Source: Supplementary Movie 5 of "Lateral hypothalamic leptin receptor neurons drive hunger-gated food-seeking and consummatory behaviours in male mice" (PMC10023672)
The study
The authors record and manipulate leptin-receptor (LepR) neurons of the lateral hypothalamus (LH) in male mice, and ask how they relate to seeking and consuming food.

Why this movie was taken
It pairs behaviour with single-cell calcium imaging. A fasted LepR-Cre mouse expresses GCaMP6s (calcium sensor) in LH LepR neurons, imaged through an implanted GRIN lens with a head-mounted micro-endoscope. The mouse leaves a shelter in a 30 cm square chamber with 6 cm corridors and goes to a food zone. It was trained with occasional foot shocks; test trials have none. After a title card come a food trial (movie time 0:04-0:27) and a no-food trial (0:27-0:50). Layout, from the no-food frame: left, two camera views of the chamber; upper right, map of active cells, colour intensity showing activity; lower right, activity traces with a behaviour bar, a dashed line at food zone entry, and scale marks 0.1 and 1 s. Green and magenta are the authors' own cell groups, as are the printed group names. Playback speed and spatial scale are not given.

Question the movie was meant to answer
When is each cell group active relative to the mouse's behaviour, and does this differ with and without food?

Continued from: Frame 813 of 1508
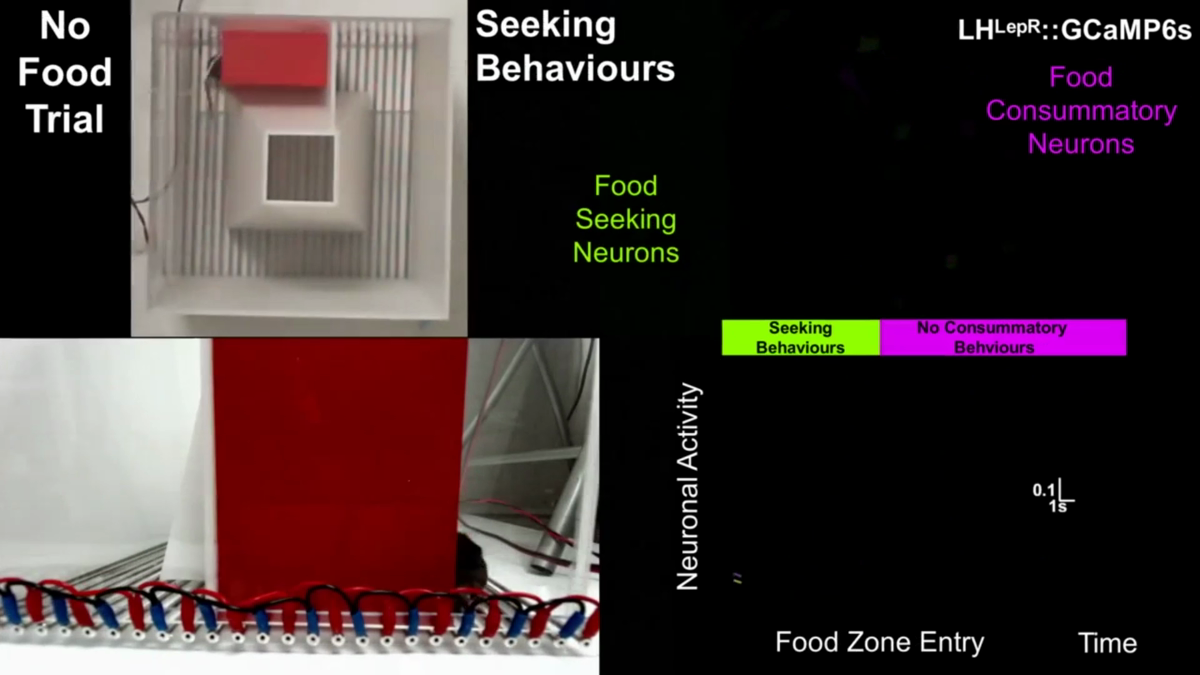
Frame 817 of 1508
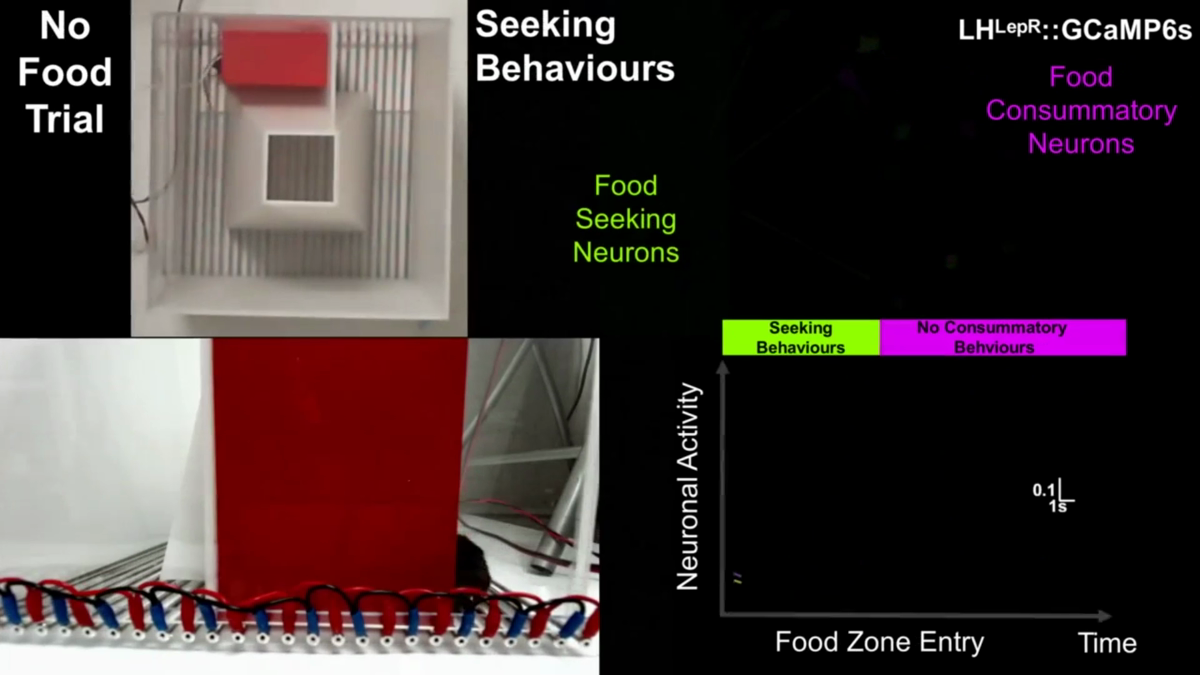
The LepR neurons and the mouse show no real change over this fraction of a second: the animal stays mostly hidden at the shelter's edge, and both traces remain short segments, low and close together. The interval is shorter than GCaMP6s usually needs to report a change in firing, so it cannot show whether either group has begun to respond. The graph axes are still fading in, which supports the earlier caution that faint cells in the map do not demonstrate neuronal silence.

The behaviour bar allots roughly ten seconds to seeking, similar to the food trial. If the approach proves comparable, the mouse is probably acting on hunger and learned expectation, and the two trials can be compared without a large difference in travel time. The seeking cells' response to departure remains to be seen.

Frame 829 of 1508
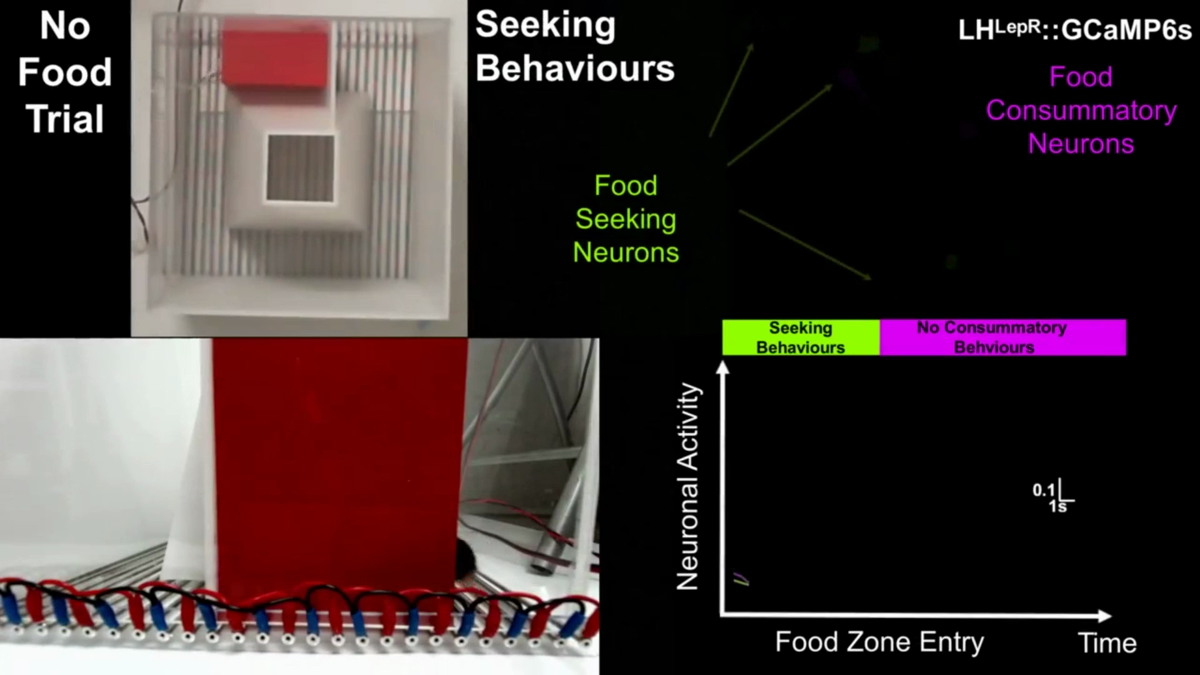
The mouse pulls back slightly behind the shelter's edge, leaving less of its body exposed, and its LepR neurons stay near baseline. This resembles the hesitation before departure in the food trial, when the seeking trace also drifted down, and would fit risk assessment or simply turning around; most of the body is hidden. Over about half a second both traces slip by only a few hundredths and come together. Such small changes lie within the earlier baseline fluctuation, so they show neither suppression nor recruitment of either group.

The animal shifts slightly in place throughout and withdraws only at the end of this interval, so it was probably lingering at the edge, undecided or turning. So far, hunger and the familiar chamber have not raised seeking activity before the trip is under way.

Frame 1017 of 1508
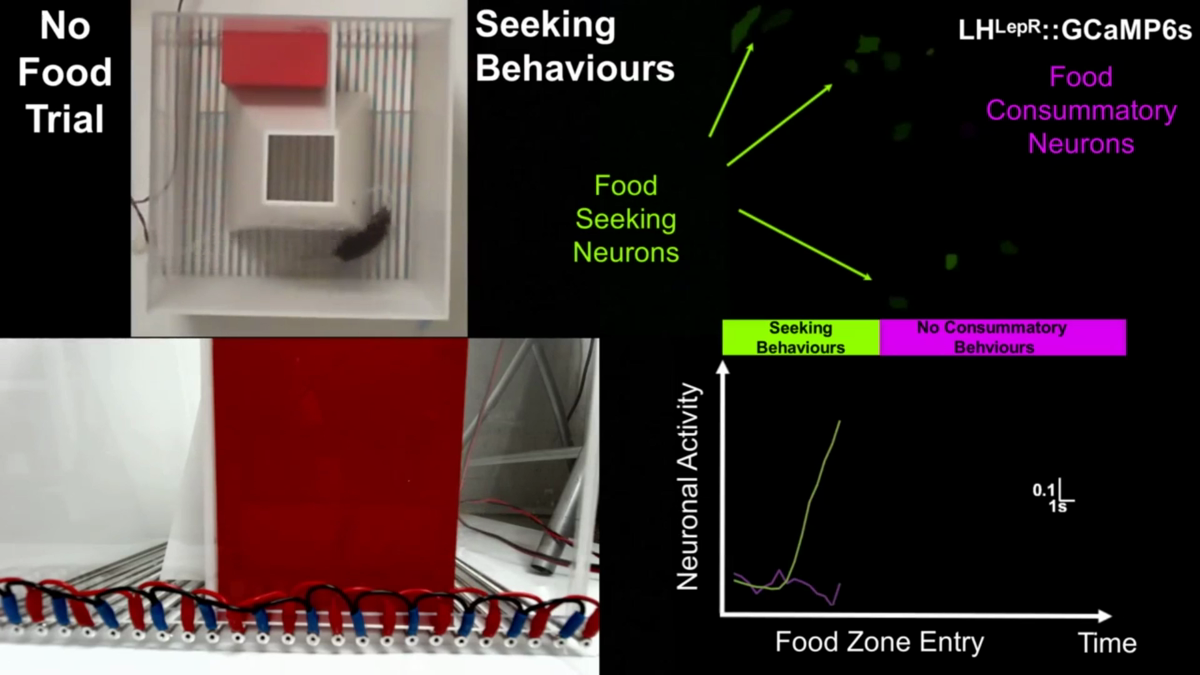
The seeking neurons switch on again without food. The mouse spends about three seconds almost hidden at the shelter; their trace edges upward just before its head emerges, steepens as it does, and climbs about 0.75 in roughly four seconds while the mouse runs down one corridor and along the next to the second corner. The slope is close to that of the food trial, and several scattered seeking cells brighten together, so the rise is again shared. Eating and fresh food cannot be driving it; learned expectation and hunger probably do, though residual odour remains possible.

Because the upturn leads the run by about a second, if plot and video are in step, and GCaMP6s lags spiking, firing probably began before departure. This weakens running speed as the trigger, and exposure in the corridor too, but unseen movement inside the shelter and locomotion during the later climb remain possible contributors.

The consummatory trace only wavers by about 0.1 to 0.15, with no clear recruitment of its cells. Travel alone therefore does not engage this group; food zone entry is still to come.

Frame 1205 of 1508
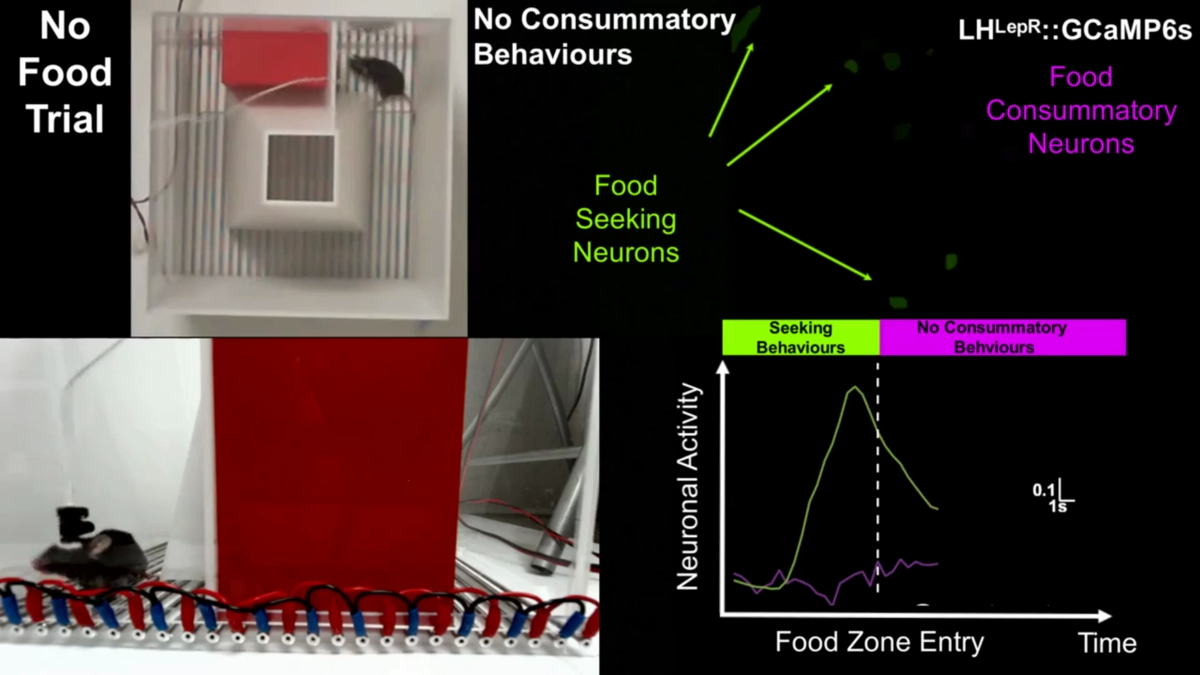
The seeking neurons peak as the mouse finishes its approach, then fall although there is no food. Their trace gains about 0.15 more during the final run, turns down roughly 1.5 seconds before scored entry, as the mouse slows into the site beside the box, and loses about 0.55 from its peak over five to six seconds. The map dims unevenly: some cells go dark while one holds steady and another brightens further after entry, so firing probably tapers at different rates. Eating is therefore not needed to end this response. Its early start points to arrival or slowing more than to the discovery that food is missing, which could prolong or speed the later fall. No hand is in view here.

The mouse stays near the food site, turning and then lowering its nose, probably investigating, so continued local searching does not sustain the peak.

The consummatory trace rises about 0.2 from its lowest trough and holds, but stays less than 0.1 above where it started, and none of its cells becomes distinct. Arrival alone thus fails to reproduce the large food-trial rise, which favours eating or food cues. The seeking peak is itself about 0.1 lower than with food, so both trials seem to share one scale and the low consummatory trace is a real difference.

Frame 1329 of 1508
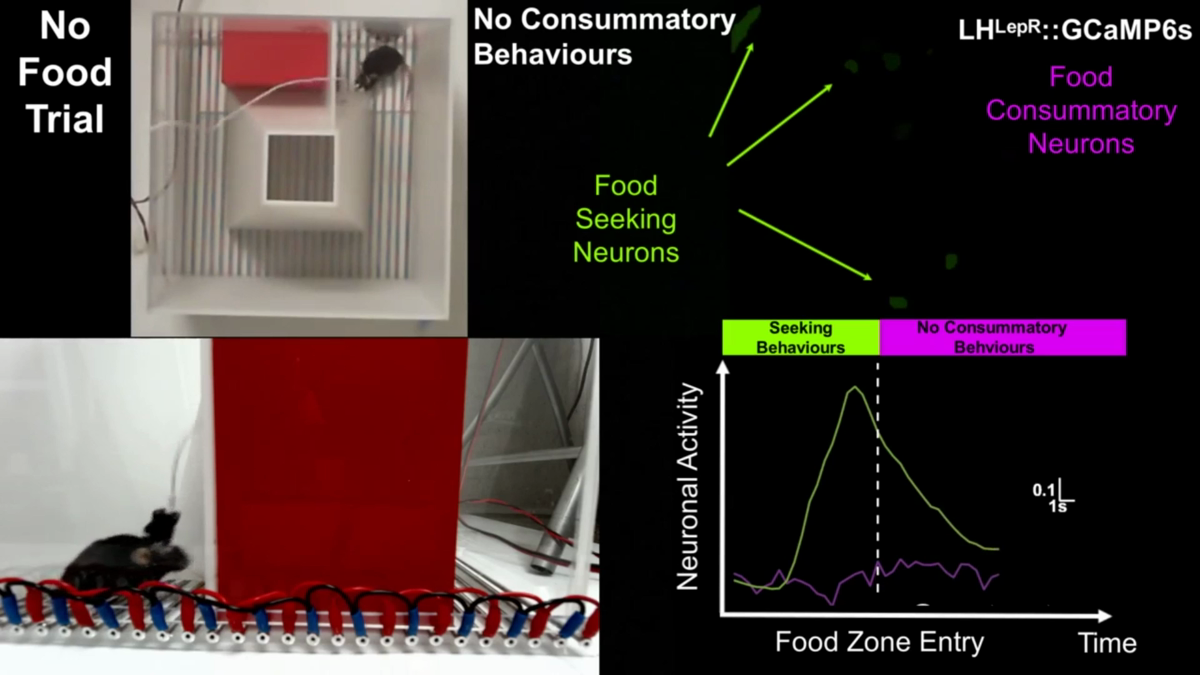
The seeking neurons finish winding down while the mouse is still searching the empty food site. Their trace loses about 0.2 more, then flattens over the last second roughly 0.15 above its starting level. From scored entry the group has fallen a little over 0.5 in about eight seconds and takes about four seconds to lose half its height, against just under three after food contact; both trials then reach a similar low level. Eating is therefore not needed for this decline, though food may hasten it. Most mapped cells fade, but one at the edge of the map reverses and regains nearly all of its approach brightness while the mouse is still searching, perhaps a renewed urge to seek or a decision to leave.

The mouse turns back to the box, probes low along its edge, then lifts its head, which probably represents sniffing for missing food. The consummatory trace dips and partly recovers within its baseline range, and no cell of that group becomes distinct. By this stage of the food trial those cells had made their second climb. Lingering with the head lowered thus does not recruit them, strengthening the case for eating or food cues, which this comparison cannot separate.

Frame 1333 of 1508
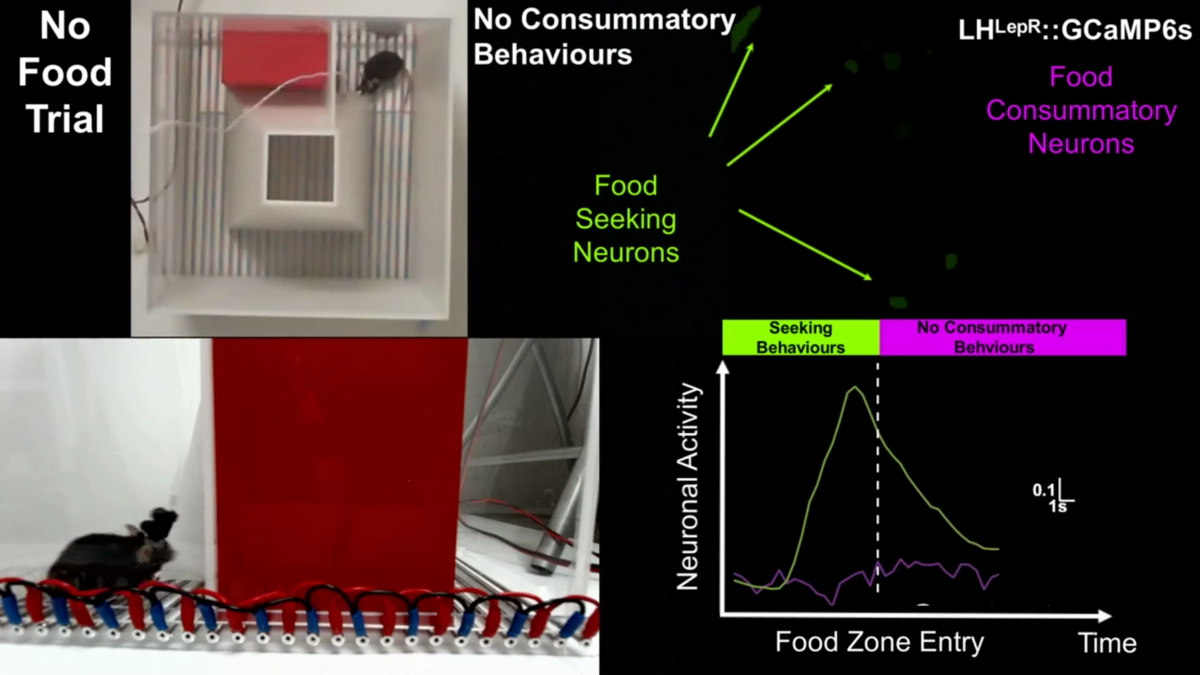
The mouse draws its forequarters back from the box and gathers its body into a more compact stance, pulling in its snout and turning its head slightly, while the LepR neurons show no measurable change. This looks like the end of one sampling bout at the empty food site, perhaps before it reorients or leaves, but a movement this brief could equally be an ordinary pause between sniffs.

Neither trace lengthens and the same faint cells persist in the map. The interval is only a little over a tenth of a second, shorter than GCaMP6s needs to report most firing changes, and the plotted traces probably update more coarsely than the video. The unchanged signal therefore cannot show that the neurons ignored this movement. If the mouse now gives up or starts a new search, the next second or two should show whether the seeking cells re-engage.

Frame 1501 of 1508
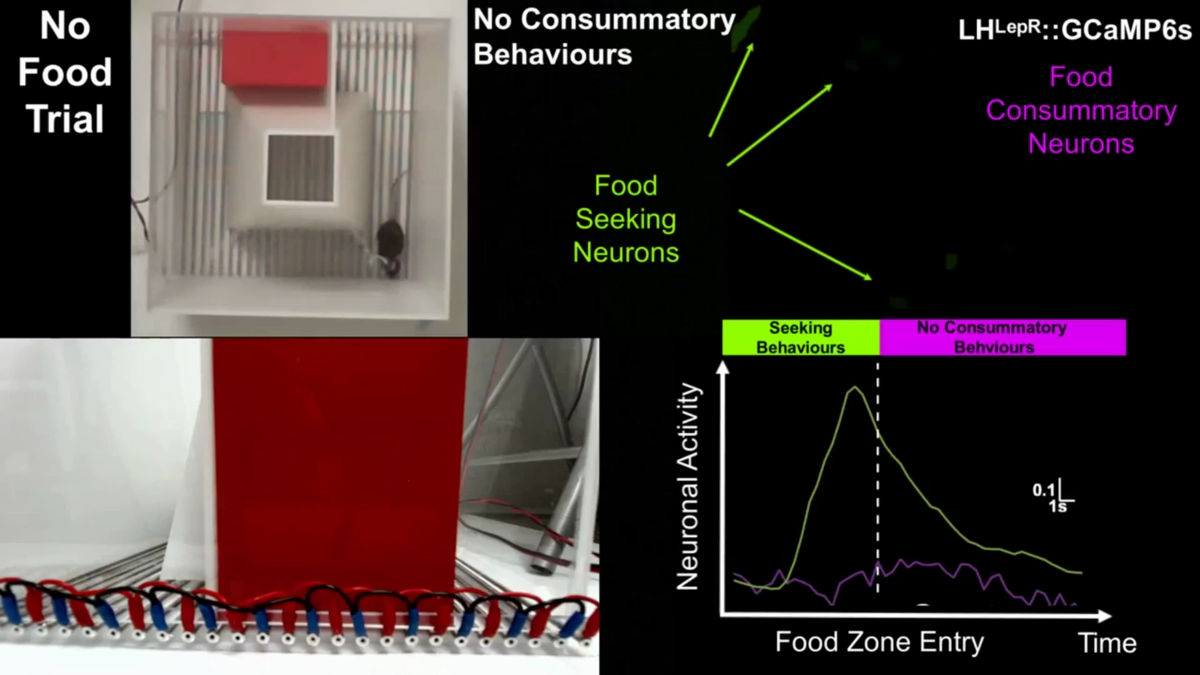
The seeking group stays disengaged as the mouse gives up on the empty food site and walks away. The animal turns from the box and travels down the corridor to its far corner, probably retracing its route toward shelter. Over nearly six seconds the seeking trace loses another 0.1, ending close to its starting level, and most of its cells fade further in the map. The exception is the edge cell that re-brightened during the search, which stays at its approach brightness to the end.

This is a partial control for locomotion and exposure. The mouse is moving, still fasted and in the same corridor, yet the group does not climb, so the outbound rise probably depended on heading for expected food. The return runs at about a third of the outbound speed, however, so a contribution from fast running remains possible.

The consummatory trace falls about 0.15 unevenly, to its earlier troughs or below, where the plot cuts it off, and no cell of that group becomes distinct. The no-food trial thus ends with seeking-related activity preserved on approach and the large consummatory rise missing. One mouse and two trials support the timing of two groups, not a causal role for either.

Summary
Hunger and remembered food must overcome perceived risk before a fasted mouse leaves shelter. LH LepR neurons, which from other work are GABAergic and raise effort for food through the midbrain (PMC6619795), appear on average to divide the task by phase. In the food trial (0:04-0:27), the mouse first hesitates at the shelter with both groups near baseline. The seeking group turns upward about a second before the run, is climbing steeply by 0:10, and levels near 0:13, as the mouse reaches the food site. By about 0:15 seeking activity is falling while the consummatory group rises. At 0:21-0:24 the consummatory group stays high as the mouse crouches facing the camera with its snout at its forepaws, probably eating.

Without food (0:27-0:50), seeking cells at matching map positions brighten again by about 0:34, then decline as the mouse slows into the empty site, while the consummatory trace stays less than 0.1 above its start. By 0:50 the mouse is walking away and both group traces are low. GCaMP6s blurs timing, so slow declines may partly reflect calcium clearance.

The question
The movie answers this clearly for the group averages in these two trials, but only partly as a general rule. Seeking activity rises from just before departure and peaks before scored food zone entry, with food (frames 313-381) or without (1017-1205). It then falls in both, halving about three seconds after food contact and about four seconds after entry without food. Consummatory activity rises just before scored contact and stays elevated with food (437-813), but shows no comparable rise without it (1205-1501).

Seeking activity therefore does not require food to be present, whereas the large consummatory response requires eating or food cues, which these trials cannot separate. The split is less clean cell by cell, because some mapped seeking cells are also active at the food. One mouse, preassigned groups and one trial of each type leave reliability open. "Drive" is not tested, because nothing is manipulated in these trials.

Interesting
The seeking group does not re-engage as the mouse walks away (frame 1501), although it is still fasted, moving and exposed. It may signal travel toward expected food rather than locomotion or exposure. Its lead over the run in both trials agrees, and in another recording of the study (Supplementary Movie 2) the bulk LepR signal barely changes during non-goal-directed walking. Confidence is moderate, because the return is about three times slower. Exposure deserves a test, since LH LepR neurons are also more active in open maze arms (PMC12586148). Speed-matched outbound, return and unrewarded runs, with and without cover, would help.

Some seeking cells are active during the meal. One goes dark after contact and returns to over four-fifths of its approach brightness, and two others are brighter during the meal than on the approach (frames 437-813). None of the three does this without food. They may respond to both approach and food. Confidence is moderate: the map's brightness scale is unknown, and the mapped cells on average stay near half their peak while the group trace falls much lower. Raw single-cell traces over many trials would settle it.

Without food, one seeking cell at the edge of the map re-brightens while the mouse is still searching and stays bright as it leaves (frames 1205-1501); with food the same cell only fades. It may carry renewed seeking or a choice to leave. Confidence is low. Repeated omission trials would test it.

The consummatory rise has two steps: it starts before scored contact, pauses, then climbs as another cell appears (frames 437-725). Sensory cues may recruit some cells and ingestion others. Confidence is low to moderate, since a hand was nearby and first bites are unresolved. Sealed odorous food, visible inaccessible food and close-up bite detection could separate these causes.

